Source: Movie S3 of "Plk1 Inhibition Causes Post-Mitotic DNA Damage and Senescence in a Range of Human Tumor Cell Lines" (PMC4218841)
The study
The authors block the mitotic kinase Plk1 in human cancer cell lines, with small-molecule inhibitors or siRNA, and examine what happens to cell division, DNA integrity and cell fate. They use blots, flow cytometry, immunofluorescence, live imaging and mouse xenografts.

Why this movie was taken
It is the control for a companion movie of HT-29 cells given the Plk1 inhibitor BI 2536 (10 nM). HT-29 is a human colon cancer line, described in the paper as p53-deficient. The cells here received no inhibitor; the caption calls them untreated, the text calls them vehicle control. It is a single grey-scale transmitted-light view, called phase-contrast in the paper, with no fluorescent marker. The printed clock runs from 00:00 to 002:23:15, which appears to be days:hours:minutes, so about 71 h; the caption says out to 72 h. The frame interval and spatial scale are not stated, and some frames in the file are repeats.

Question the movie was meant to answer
How do HT-29 cells without inhibitor behave over about three days: do they enter and leave mitosis, how long does each mitosis last, and what becomes of the cells afterwards?

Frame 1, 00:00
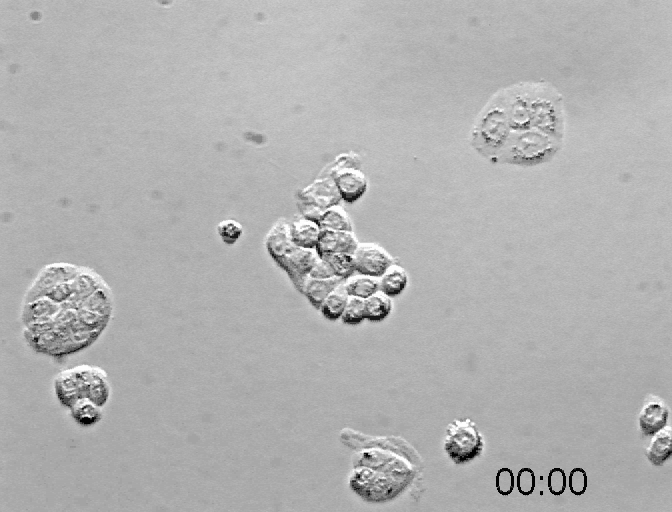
HT-29 cells are colon carcinoma cells that keep much of their epithelial character: they adhere to one another and grow as islands. In cycling cells, Plk1 rises toward mitosis, where it helps centrosomes mature, builds the bipolar spindle, supports chromosome attachment and promotes cytokinesis. Here Plk1 is left active, so this culture sets the normal timing and outcome of division against which BI 2536 will be judged. With no chromosome marker, mitosis must be read from shape: a cell rounds up, loses its nuclear outline, cleaves in two and respreads.

The culture is sparse, with plenty of free substrate for growth. Most cells sit in small clusters, and many show outlined nuclei, indicating interphase. The central cluster is loosely packed, with plump, rounded cells along its edge, whereas two islands have flattened into smooth-edged sheets. The flattest contains about four nuclei with barely visible borders between them, so tightly joined cells and a multinucleate cell cannot be told apart yet. The lowest cluster extends a thin lamella, so some cells are actively spreading. One isolated round cell is covered in blebs; it may be dying, poorly attached or mitotic. Rounding alone does not prove mitosis, so no division can be claimed from this frame.

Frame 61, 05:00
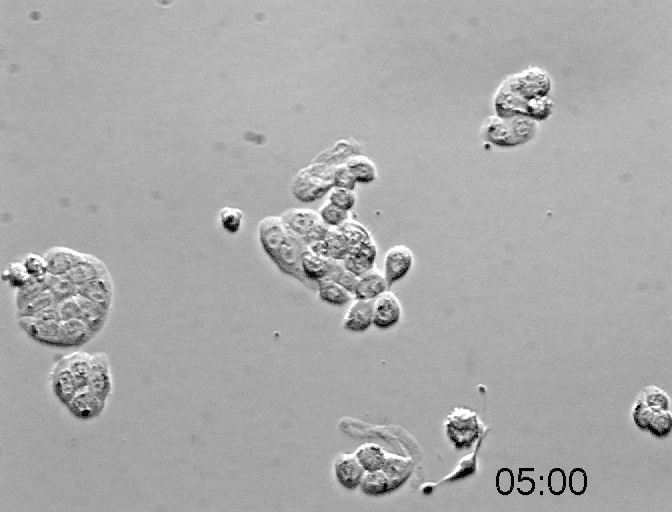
Untreated cells enter mitosis, divide and respread within a few hours. In the flattest island, a cell still flat at 01:00 is a ball by 01:20 and two bodies by 01:50; its neighbour is a ball by 01:40 and cleaves by 02:20. Rounding to cleavage thus takes about 30-40 minutes, and the small round pair lying side by side at 02:30 is one daughter from each mother. Both have flattened around a nucleus by 05:00, so the sheet was not one multinucleate cell. At the top of the central cluster, a cell already round at 00:00 keeps its nuclear outline until 02:00, loses it by 02:10 and is two cells by 02:40: rounding long preceded mitosis, but cleavage followed nuclear loss quickly. An edge cell of the large left island is a ball by 04:30 and a blebbing pair by 05:00, so blebs here accompany cleavage, not death. Active Plk1, which furrow contraction requires in other human cells (PMC1853238), probably permits this.

The isolated blebbed cell smooths and elongates by 02:20. A small dark body stands at its pole by 02:30 and draws out into a thin cell, whether pinched off or newly landed. The main body then turns lobed at 03:40-04:10 and compacts again, so it may have divided. The lowest cluster's cells have just plumped up, perhaps preparing to divide.

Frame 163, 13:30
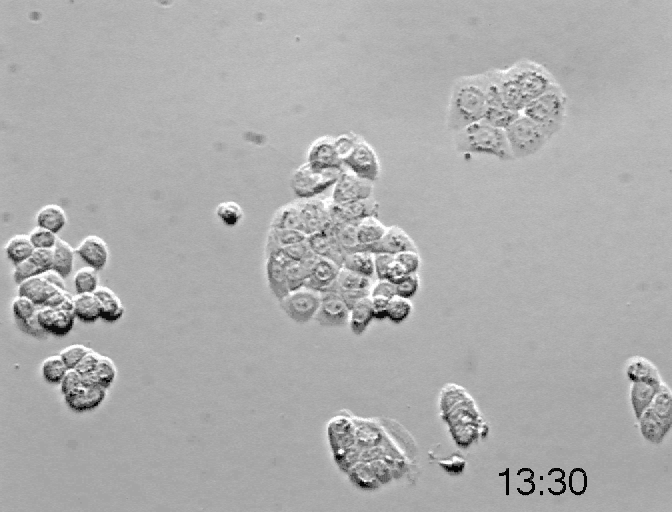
Untreated islands remodel while their cells divide, and one small island divides almost as a unit. In the island below the large left one, four joined, nucleated cells draw apart from 10:30 and are all balls by 11:10. One cleaves by 11:10, two by 11:50 and the last by 12:30, and the small daughters pull together into a clump by 13:30. These cells probably share recent ancestry and so cycle timing. The first to cleave looks like a single elongated body from 11:30, so its daughters may have rejoined, or merely overlap. The large left island loosens for mixed reasons: an edge cell round by 06:10 is a pair by 06:50, and others bleb or pair between 09:00 and 12:30, while some plump neighbours, many probably recent daughters, respread slowly.

In the upper-right clump, a cell rounds by 09:20, cleaves by 09:50 and is back by 12:00 in a thin sheet with granule-ringed nuclei. The central cluster closes into a broad epithelial patch, though its right margin stays plump.

The isolated blebbed cell is three bodies by 08:00, a small ball and two cells sharing a straight border, and then spreads as a compact group; blebbing and prolonged rounding were compatible with survival. The thin cell beside it retracts into a small, dense remnant and may be dying.

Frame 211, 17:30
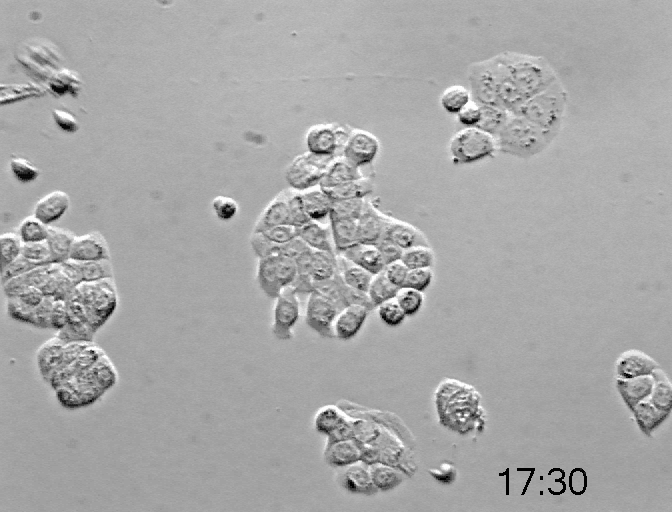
The left islands pull their plump cells, many of them probably recent daughters, back into cohesive epithelium, so their loosening was reversible. The large island closes its gaps from about 14:50, has a mostly smooth margin by 16:50 and joins the island below through a narrow bridge. Nuclei are outlined in many cells, so most are in interphase and widespread death is unlikely; renewed cell-cell adhesion and actomyosin tension probably drive the compaction. The central patch partly does the reverse: cells at its lower edge retract and separate, and a cleft opens inside, while its right margin spreads.

In the thin upper-right sheet, an edge cell flat at 16:30 is a ball by 16:40, shows a central bar at 17:00, probably a metaphase plate, and is two round bodies by 17:10. Rounding to cleavage takes about 30 minutes, and the continuous sequence excludes a floating cell having settled there. Its lower neighbour is retracting at 17:30 with its nucleus still outlined; it may be about to enter mitosis.

The elongated clump at upper left shifts and blurs between views, so it is drifting, detached material rather than migrating cells.

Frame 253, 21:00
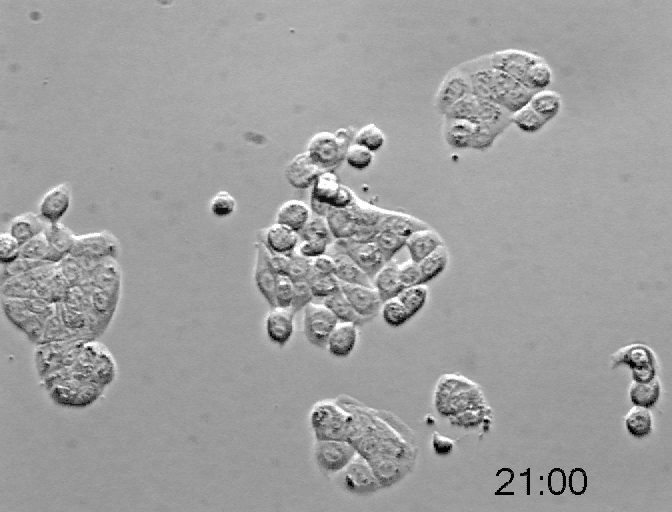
Untreated HT-29 cells complete several mitoses quickly and rejoin their sheet. In the upper-right island, the two round bodies flatten into the margin by 18:40. Their plump neighbour is a ball by 17:40 and a blebbing, two-lobed figure by 18:00, then respreads, so the outlined nucleus at 17:30 belonged to a cell just short of mitosis. On the opposite margin, two more cells round up by 18:50 and 19:10; both have cleaved by 19:50, one of them blebbing, and most of their daughters have respread by 21:00. Blebbing here fits cortical contraction during cleavage, not death.

At the top of the central cluster, a cell loses its nuclear outline by about 19:20, stays round through 20:40 and is two at 20:50, so timing varies between cells. Beneath it, another is a ball by 18:20, shows a bar at 18:30-18:40, probably a metaphase plate, and cleaves by 18:50; a third rounds by 19:00 and cleaves only at 20:20. The daughters of the 18:50 division first flatten, then refractile bodies stand in their place from 20:00. They are probably those daughters pulling up again, although death is not excluded.

The right-edge cluster loosens into a chain, while the large left island stays flat and cohesive.

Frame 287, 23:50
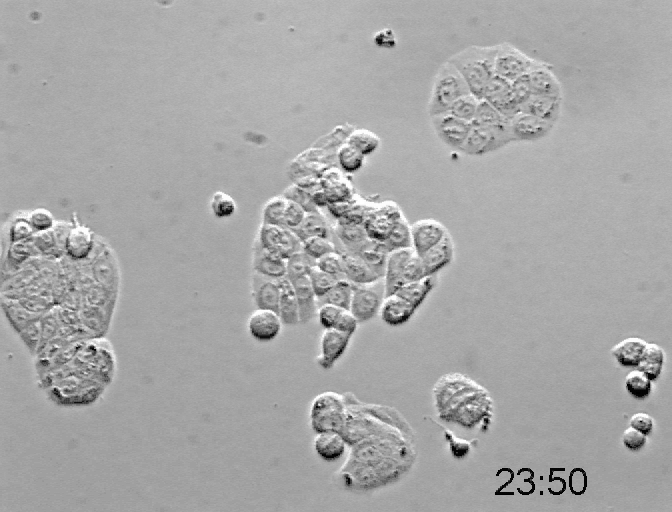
Untreated HT-29 cells divide in a burst, probably several neighbours with similar cycle timing rather than true synchrony. In the central patch, two plump cells on the upper left flank lack nuclear outlines at 21:30, are two pairs by 22:00 and are back in the epithelium by 23:00. The upper margin pulls up into balls, blebs and cleaves over the same period. At the lower edge, a cell still nucleated at 22:20 is round by 22:40 and two by 23:20. The lowest chain cell, round at 23:00, blebs into two lobes and becomes a pair by 23:50. Cleavage soon after rounding fits working Plk1-dependent spindle assembly and cytokinesis.

The upper-right island's edge cells round and bleb again at about 21:10-21:50, then flatten, leaving about twelve nuclei in a smooth sheet, so its divisions feed growth.

The top pair behaves oddly. The two bodies close up at 21:20 and look like one blebbing ball, about their mother's size, at 21:30; by 21:50 there are two lobes that stay pressed together to 23:50. The first furrow may have regressed before a second cleavage, or the daughters simply overlapped. A ball beside them seems two-lobed at 22:30 and is gone by 22:40, so it probably detached while dividing.

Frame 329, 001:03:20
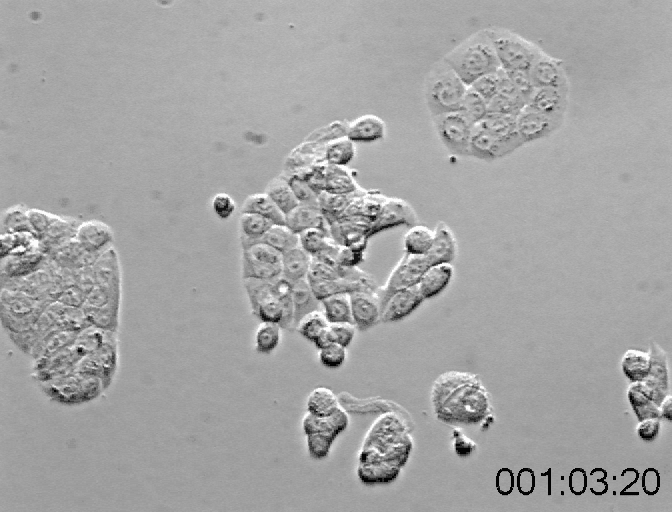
Untreated HT-29 cells keep dividing quickly, even inside a confluent sheet. In the upper-right island, an interior cell flat at 00:20 is rounded by 01:00, briefly opening a gap; by 01:40 two small round cells lie there, and by 02:10 they have flattened back among their neighbours. Mitotic cortical tension probably opens the gap, then renewed spreading and adhesion close it. At the central patch's lower left, the ball at 23:50 blebs into two by 00:20, and one daughter later shows a nucleus. The tail cell beside it rounds by 01:00 and blebs by 01:40, probably dividing.

The patch itself tears: a cleft widens from 01:00 into a large hole by 02:40. A ball appears at its edge only after the cleft begins, so contractile tension and weakened junctions better explain its start. That ball's fragmented successor could be daughters or dying.

The lowest cluster also splits, leaving a thin strand between two groups. The left group blebs strongly at 02:40 but is smoother by 03:20, so its fate is open.

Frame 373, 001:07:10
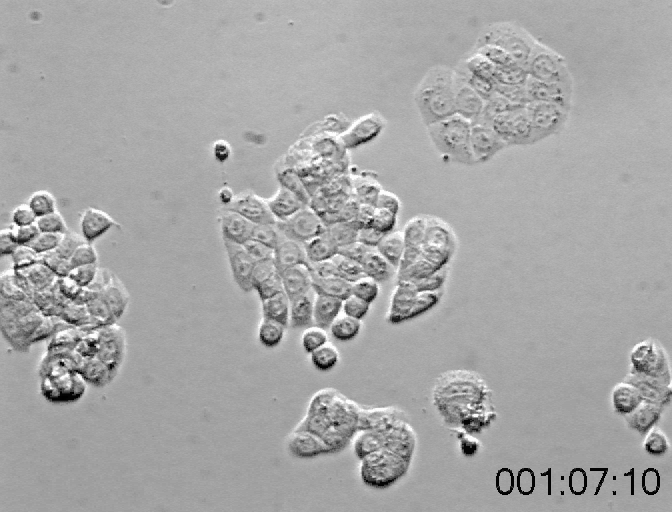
The upper-right island again divides quickly, but its edge heals more slowly than its cells respread. Two cells flat at 04:05 are balls by 04:45; one is a pair at 05:15 and the other at 05:45, and all have largely flattened by 06:25. A notch beside the first remains at 07:10, so mitotic pulling probably opened the margin and adhesion has not yet closed it.

The torn central patch loses its right arm as a separate islet by 04:45, then packs cells into most of the gap. A ball on its lower edge at 05:15 elongates by 05:45 and seems to become two by 06:25, a probable division.

The lowest cluster's groups rejoin as their strand shortens and broadens. The left group, whose fate was open, has spread with visible nuclei, so its blebbing was not lethal. Conversely, the compact group nearby develops a ring-like refractile body at 05:45, then granular fragments, suggesting one cell died. The large left island loosens again; its many balls cannot all be called mitoses.

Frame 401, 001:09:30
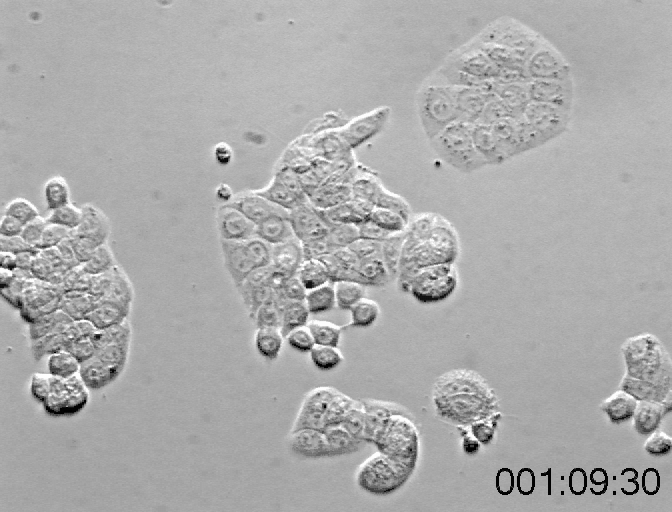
Untreated islands now mostly re-seal, so the earlier tears look like reversible failures of adhesion. In the upper-right island, the notch left beside the dividing cells persists to 07:50, then fills by 08:20; edge cells probably spread a lamella across it, restoring a smooth margin hours after the daughters flattened. The central patch regains its detached right islet by about 08:20, although the islet's lower cells are then plump and blebbed. At the patch's lower edge, cells instead pull apart into an open ring joined by thin strands; many keep visible nuclei, so they are mostly loose interphase cells. A cell just above them is different: it is a ball by 08:10 and two by 08:50, another quick division.

The large left island again becomes cohesive, drawing a tapered outlier back into its margin. Its blebbed lower clump separates from the sheet by 09:30, and its fate remains open.

In the lowest cluster's right arm, a ball at 07:50 seems two-lobed by 08:20 and has flattened by 09:10, probably another quick division. The nearby compact group keeps a nucleated, spread body beside its fragments, so any death there was limited.

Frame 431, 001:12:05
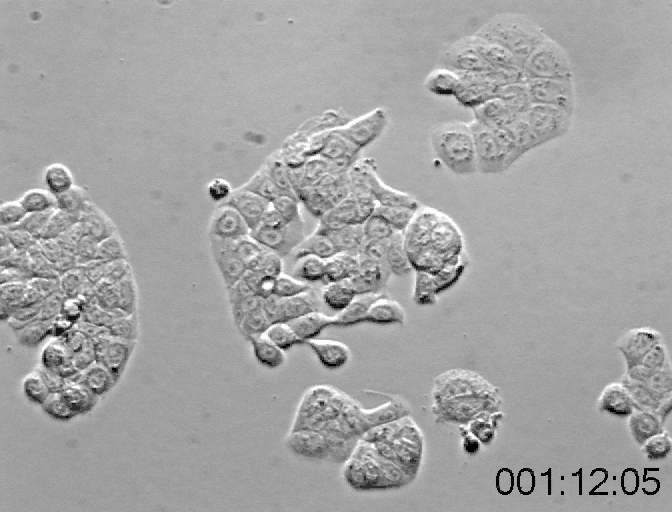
Untreated HT-29 cells go through another burst of quick divisions, and rounding again coincides with openings in the sheet. In the upper-right island, two cells flat at 10:25 are balls by 10:55. The inner one blebs and cleaves by 11:15 and the outer by 11:35, so rounding to cleavage takes under about 70 minutes. Most daughters are respreading at 12:05, but the notch stays open.

The central patch tears by 10:25 with a ball on the new edge; this becomes two by 11:15, then two flattened cells with nuclei, while the gap narrows. Mitotic retraction may have helped open this tear, though general tension could also have done so. In the right islet, a ball at 10:55 is a pair at 11:15 and is soon reabsorbed.

The left island's blebbed clump, whose fate was open, rejoins the sheet with visible nuclei, so most of its cells survived. Refractile blebbing bodies along that seam at 12:05 could be dividing or dying cells.

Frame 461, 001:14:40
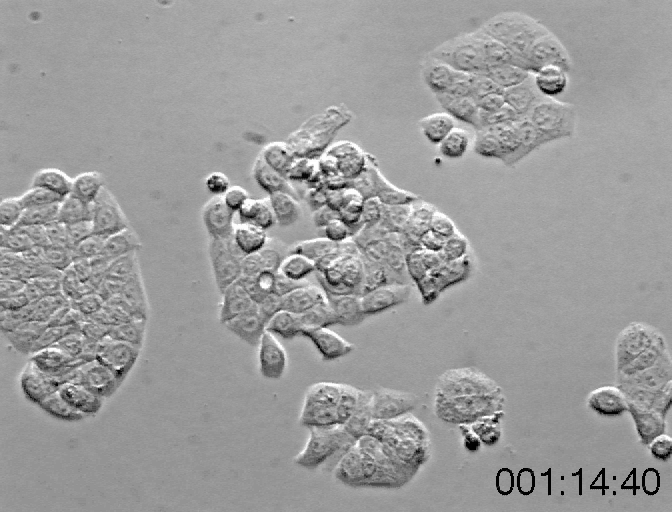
Untreated HT-29 cells enter their densest burst of mitoses so far, and the rounding helps pull the central patch open. At its top, two flat cells at 12:35 are balls by 13:00 and about four small bodies by 13:20. Lower down, the ball at 12:05 blebs, is a pair by 13:00 and soon flattens. Around the upper gap, many cells then round up and bleb between 13:50 and 14:20 while the gap widens. Most are probably dividing, but they overlap too much to exclude a death among them.

In the right islet, a round cell with a central bar at 14:20, probably a metaphase plate, is replaced by smaller cells at 14:40. That alignment is what working Plk1 should allow.

The upper-right island's isolated edge cell and its neighbour are both balls by 13:30 and two pairs by 14:00, so adjacent cells again divide together. The old notch has largely filled, but another opens beside a mitotic-looking ball on the opposite margin.

The left island's seam bodies disappear by 12:35 and cohesive sheet remains; they flattened or were shed.

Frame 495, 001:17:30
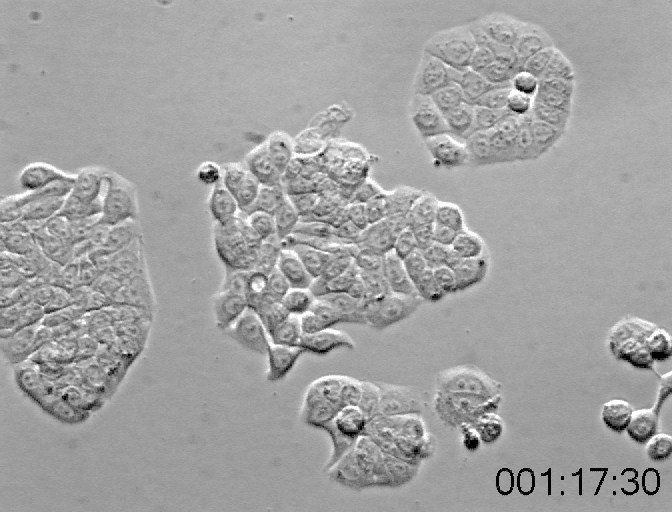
Untreated HT-29 cells finish the mitotic burst and rebuild their sheets. In the upper-right island, the ball at the margin is replaced by two small bodies by 15:10, and more edge cells round up; one at the top becomes a pair by 15:40. By 16:40 most of this crowd has flattened into a smooth margin that encloses the old notch as an internal gap. An interior cell beside the gap then rounds by 17:00 and is two by 17:30, so cleavage takes under about 50 minutes, fitting intact Plk1-dependent mitosis. The earlier isolated pair has rejoined the sheet.

In the central patch, the blebbing crowd compacts by 15:10 and spreads as nucleated epithelium by 17:30, making widespread death there unlikely. Three balls lower down become pairs in turn, at 15:40, 16:00 and 16:40, while the gaps close. Daughters' respreading and renewed adhesion probably supply the sealing.

The right-edge cluster instead breaks into rounded cells joined by strands, some blebbed; mitosis, loosening or death all remain possible.

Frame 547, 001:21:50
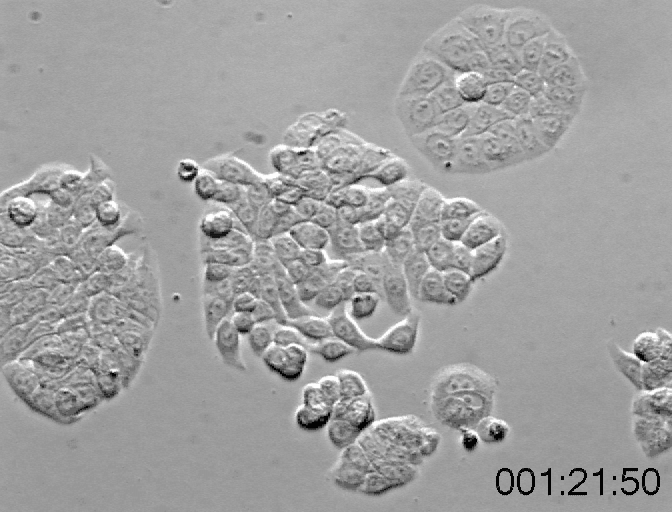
Untreated HT-29 cells keep dividing promptly, and the upper-right island shows a complete repair cycle. Its interior pair has flattened and almost closed the gap by 18:20; the sheet stays smooth until another interior cell rounds up by 21:50. In the central patch, a cell flat at 18:20 is a ball at 19:00, a pair at 19:40 and reabsorbed by 20:20, again consistent with intact Plk1-dependent division.

Lower in the patch, another ball appears by 20:10 as a hole opens beside it, and it blebs into two bodies at 20:40. One daughter sinks back into the sheet by 21:00; its sister, smaller and darker, stays round on the edge of the widening hole at 21:50. Sisters can thus respread at different speeds, perhaps because one lacks neighbours to adhere to. In the left island, one edge cell stays round from 19:40 to 20:40 and cleaves only by about 21:10, slower than most. Tension probably then splits the island's upper margin into spikes.

The lowest cluster separates; its left group blebs and probably sheds debris, then smooths by 20:20. The right-edge cells compact and partly spread before rounding again, so their earlier break-up was mostly survivable. Beside the compact group, the body left among the fragments has swollen into a clear sphere around a dark, condensed mass, which fits a cell already dead.

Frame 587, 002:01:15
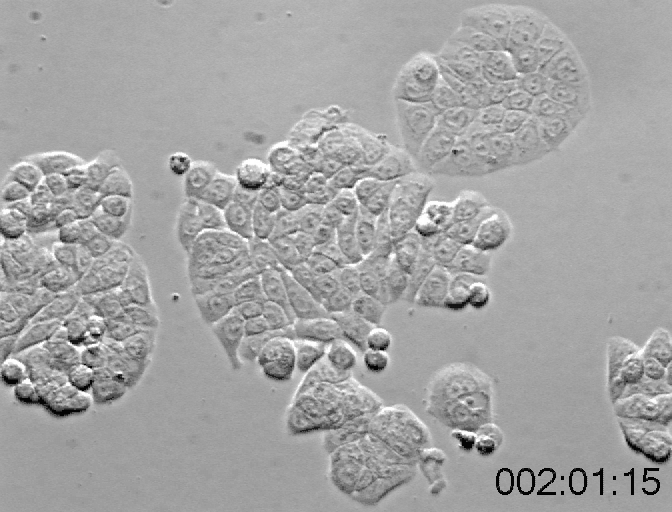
Untreated HT-29 cells divide in another cluster of quick mitoses, one of which releases a bridge at the central patch's lower edge. The nucleated cell at the end of the thin strand loses its upper anchor by 23:35, rounds on a drawn-out tether by 00:05, is a ball at 00:45 and two cells at 01:15. Mitotic loss of substrate adhesion probably freed it, turning the enclosed hole into an open bay. The dark round daughter on the hole's edge lightens, shows a nucleus by 22:20 and rejoins the edge beside its sister by 23:35, so it respread about three hours after cleavage rather than dying.

In the upper-right island, the interior ball is a pair by 22:20, and further cells round and pair by 00:05. Nearly all are flat by 00:45, leaving a marginal notch. The right islet gains a pair and a blebbing, two-lobed figure, both probably divisions.

The lowest cluster's blebbed group spreads by 23:05 and meets the patch by 01:15, so islands also grow by fusion. In the left island, a ball at 23:45 is a pair by 00:15, so divisions contribute to its renewed loosening; its lower cells become plump and blebbed, their fate unresolved.

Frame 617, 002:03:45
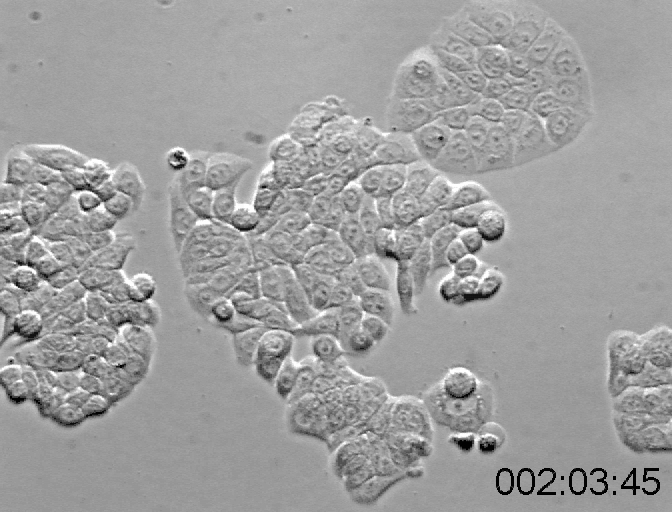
Untreated HT-29 cells continue to divide quickly while the central patch tears in new places. The patch begins to pull away from its right islet by 01:45, before a ball appears on the torn edge at 02:05. Tissue tension probably started this tear, with mitotic rounding adding to it. That ball blebs into two lobes by 02:55 and is small, flattening cells by 03:25, so rounding to cleavage takes under about 70 minutes. At the patch's lower-left edge, another cell is a ball by 02:35 and two small bodies by 03:15. The ball on the upper left flank cleaves by 01:45 and respreads by 02:25. A deep cleft then opens nearby between 03:25 and 03:45 with a new ball at its base; here rounding and tearing cannot be ordered. The lower-edge pair has rejoined the epithelium.

In the compact group, one cell retracts at 02:25 and is a ball from 02:55 to 03:45 above a nucleated flat neighbour. It is probably mitotic, but has not yet cleaved.

The left island's plump, blebbed cells, whose fate was open, settle back into nucleated sheet, so most survived.

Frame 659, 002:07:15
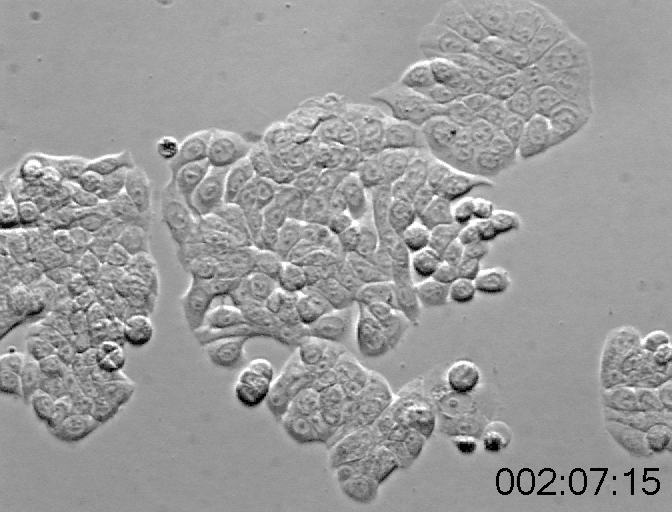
Untreated HT-29 cells divide quickly again, and the cleft in the central patch heals. The ball at its base becomes two small bodies by 04:55, and the cleft is gone by 05:25, so the respreading daughters probably help restore adhesion. In the upper-right island, a marginal ball at 04:55 is a pair by 05:25; rounded cells on its left edge bleb by 06:15 and are nucleated and flat by 07:15.

Where the patch joins the lowest cluster, two joined, nucleated cells pull up into balls by 06:05, and the upper one blebs and cleaves by 06:45, leaving a three-lobed clump. The junction opens into a bay from about 06:15, so rounding probably released that link.

Not every round cell is mitotic. The one in a gap at the lower left is a daughter of the 03:15 cleavage; it shows a nucleus by 04:55 and flattens by about 07:05. The compact group's ball has stayed whole for over four hours. A faint oblique band across it could be a metaphase plate, so it is either badly delayed in mitosis or non-mitotic. In the left island, earlier refractile bodies settle into the sheet, but by 07:15 a new ball carries a cross-shaped furrow. It could be a multipolar division or overlapping daughters.

